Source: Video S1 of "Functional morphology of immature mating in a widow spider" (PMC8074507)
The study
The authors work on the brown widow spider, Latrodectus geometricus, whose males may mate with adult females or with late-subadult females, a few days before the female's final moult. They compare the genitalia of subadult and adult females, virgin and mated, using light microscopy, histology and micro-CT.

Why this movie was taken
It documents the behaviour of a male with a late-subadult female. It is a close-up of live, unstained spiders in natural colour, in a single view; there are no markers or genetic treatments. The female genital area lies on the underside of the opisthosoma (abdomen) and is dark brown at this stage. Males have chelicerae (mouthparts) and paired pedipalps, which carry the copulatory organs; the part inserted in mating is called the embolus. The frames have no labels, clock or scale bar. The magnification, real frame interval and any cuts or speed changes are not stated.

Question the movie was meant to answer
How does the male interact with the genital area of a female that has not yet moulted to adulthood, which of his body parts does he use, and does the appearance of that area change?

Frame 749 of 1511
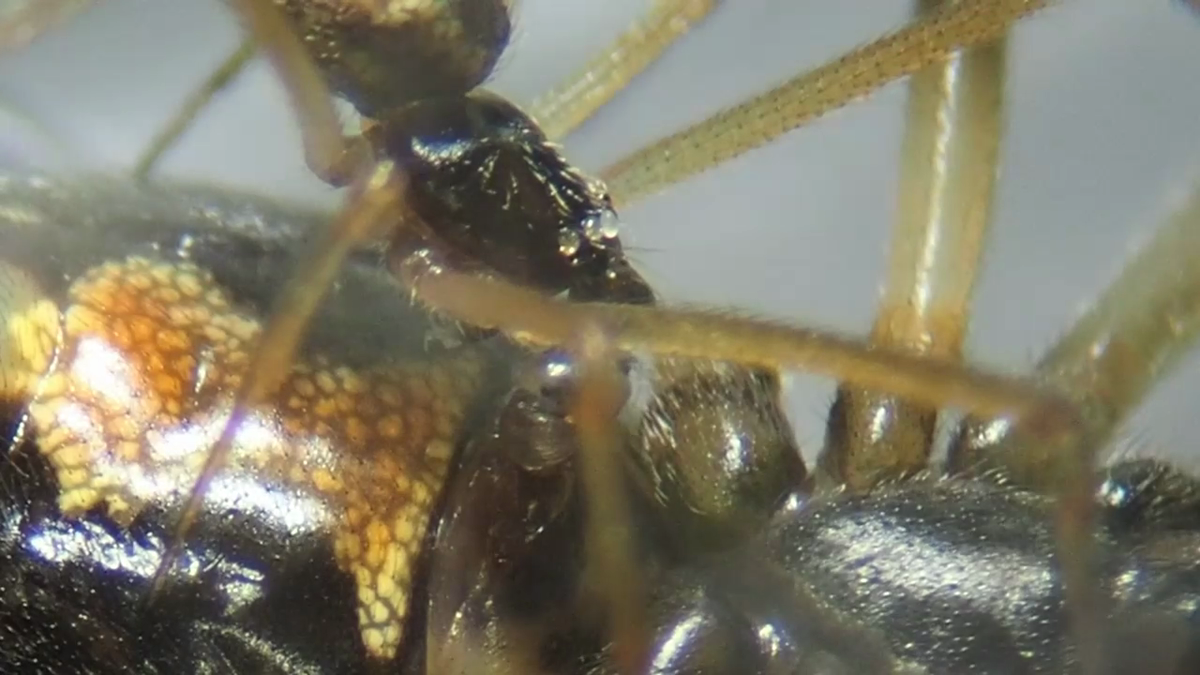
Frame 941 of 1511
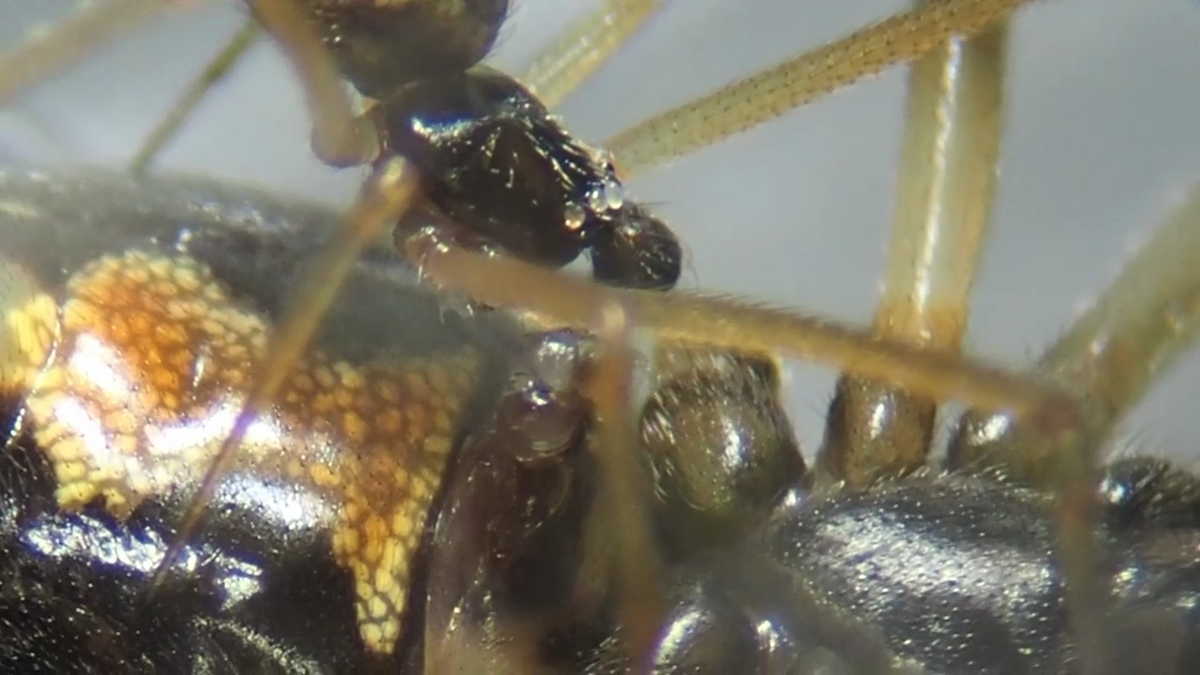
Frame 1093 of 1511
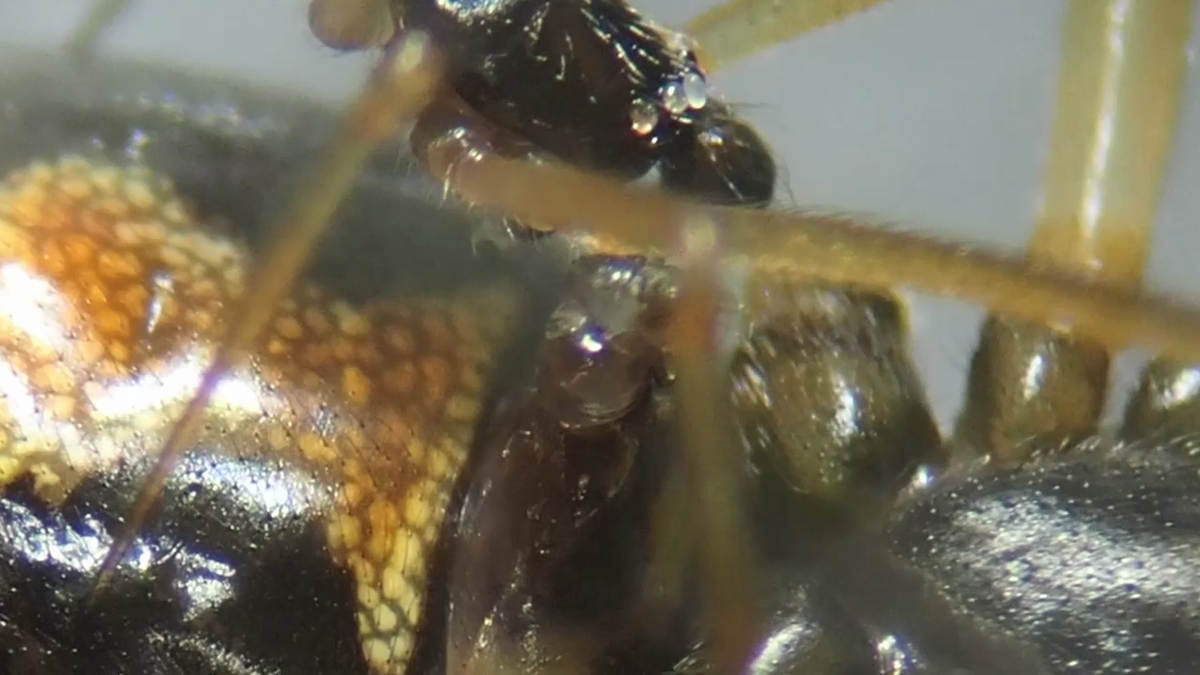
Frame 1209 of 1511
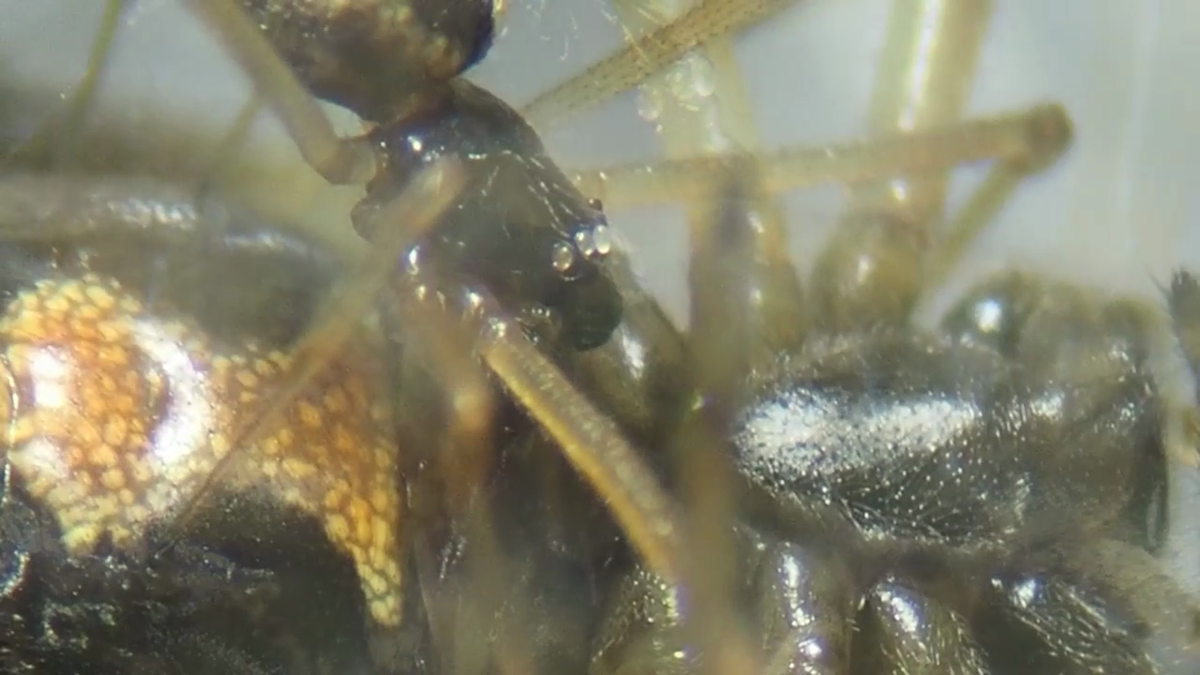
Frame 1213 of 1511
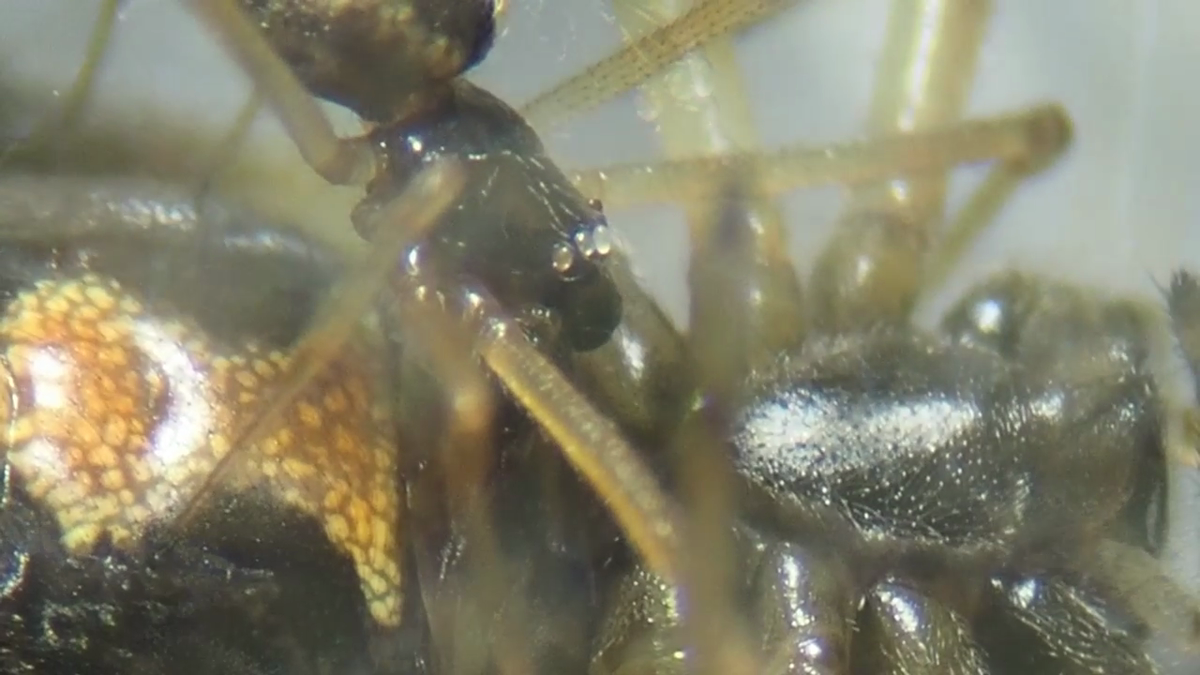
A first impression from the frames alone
The free palp and the coupled bulb's dome cycle together, with the dome lagging. Seen: the free palp snaps forward when the dome is lowest. The dome rises while that palp stays out and sinks while it is folded, over several cycles, and his prosoma rocks in time. The free palp does not visibly touch the female, so tapping or copulatory courtship is a poor explanation. Established: the bulb's haematodocha is inflated by haemolymph. Inference: one prosomal pressure pulse may extend a low-resistance limb at once and fill a stiff, embolus-loaded bulb slowly. The exposed palp would then be an outside readout of internal pumping. His legs stay braced through each pulse, so leg muscles or joint geometry would have to resist the same pressure, or the palps are driven by their own muscles.

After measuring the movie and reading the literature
Spider's idle palp beats with the pumping one
In one filmed mating, a male brown widow's unused palp flicked out at the start of every measured pump of the coupled palp, and the soft dome on the coupled organ swelled and emptied more slowly behind it.

A male brown widow uses one palp at a time. In the middle of this movie one palp is coupled to the female and the other hangs free before his face. The first reader said they cycle together. In this one pair, that is right.

With drift removed by tracking a female coxa, the free palp snapped out within one sampled step of the coupled dome's minimum in 5 of 5 measured onsets, 69 to 75 frames apart. His prosoma rose with it, at zero lag. The dome lagged in 4 of 4 complete cycles, by 3 to 15 frames depending on the measure, and a second, less saturated palp measure agreed. The delay is clearest near the peak and in emptying: the palp is half folded at 39-42 frames, and dome height and junction are half down at 60-66. On the rise it is close to the sampling limit, and for one dome measure is not seen. The pale membrane itself thickens, so this is more than glare.

Mechanism is untested: no pressure, muscle or single-palp experiment exists here. The same species is known to pump haemolymph rhythmically into the bulb's membrane (PMC11963396), so the pumping itself is not new. A slow-filling chamber fits the traces (r=0.91-0.95), but its constants were fitted.

The first reader's stronger idea, that shared pressure passively throws the free palp out, met one test inside the movie and failed it. After withdrawal, the uncoupled bulb came out twice and went in once within the measured stretch; in 3 of 3 transitions the other palp moved opposite to the prediction. A different view and stage make this suggestive, and a cruder measure gave a weaker link. I therefore favour a coordinated motor act with a hydraulically filled bulb, and keep passive pressure at about 20%.

The source paper's caption mentions only biting, insertion, sperm transfer and withdrawal. Figures 2, 3 and 9 and both supplements show anatomy, plugs and tests, not movement. No open paper I found describes the coupled movement, and in one pholcid the idle palp stays motionless. An older theridiid account that I could not open may contain it.

Next: film several pairs at known speed from two angles, with the free palp immobilised in some and pressure measured. Passive pressure predicts extension at every inflation, coupled or not; motor coordination does not.

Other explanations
1. Passive readout: one prosomal pressure pulse throws out the free palp and slowly fills the bulb. For: zero-lag prosoma and palp, lagging dome, low-pass fit; the uncoupled bulb came out within about 3-6 frames, as an unloaded bulb might, though the whole palp also turns. Against: opposite palp movement in 3 of 3 uncoupled transitions. About 20%.

2. Mechanical tug: the rising prosoma stretches the membrane. For: the lift is synchronous, and early dome rise is not clearly later than the palp. Against: the dome keeps rising after the eyes plateau and stays high while they fall. About 8%.

3. Courtship or tapping by the free palp. For: rhythmic. Against: it swings in free space, no contact seen; contact behind the leg when folded cannot be excluded. About 7%.

4. Embolus threading rather than sperm-transfer pumping: a question of stage, not mechanism, and compatible with the best explanation. Shallow inflations accompany threading in this species. Not separable here.

5. Artefact (drift, glare, looped editing). Against: registered measures, varying cycle length, smooth frames, two independent palp measures. Under 5%.

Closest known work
Nearest: PMC11963396 (opened in part), same species including immature matings. It reports rhythmic haematodochal inflation and deflation by haemolymph, shallow in threading and full in sperm transfer, as personal observation. So the pumping is known. Left as new: the free palp and prosoma moving at each pump, and the measured dome lag, in one pair.

PMC10230183 (opened in part), pholcid Gertschiola neuquena: the non-inserted palp 'remains motionless' while the inserted bulb moves. Opposite behaviour.

PMC6813115 (opened in part): palpal organ inflated hydraulically, no muscles found in it; no free-palp data.

PMC11847614 and PMC5717652, opened in part: haematodochal expansion, and contralateral insertions; no such coupling found.

Not reachable: Knoflach 2004 on theridiid copulation, cited in PMC11963396, may already describe it. Leg-spine erection during haematodochal pulses in other spiders is recalled from memory and untested.

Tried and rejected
Specular-highlight centroid as dome height: confused by two highlights, replaced by kymograph edge and junction. First eye template failed when the palp folded, replaced by a rotated eye-only template. Base-line and leg-edge trackers jumped between features, so the first reader's point about braced legs is untested. Palp dark area saturates, so tip reach was added; the lag survived. First bulb metric in the uncoupled segment read zero and was discarded; pale area recovers the visible event at 1408-1411. The knob dark centroid, partly hidden by a leg, gave a weaker and gradual link; template tracking with two reference frames gave the same sign in 3 of 3 transitions. A strong rise delay was dropped: at half height it is near the sampling limit. Biting segment viewed, no claim made.

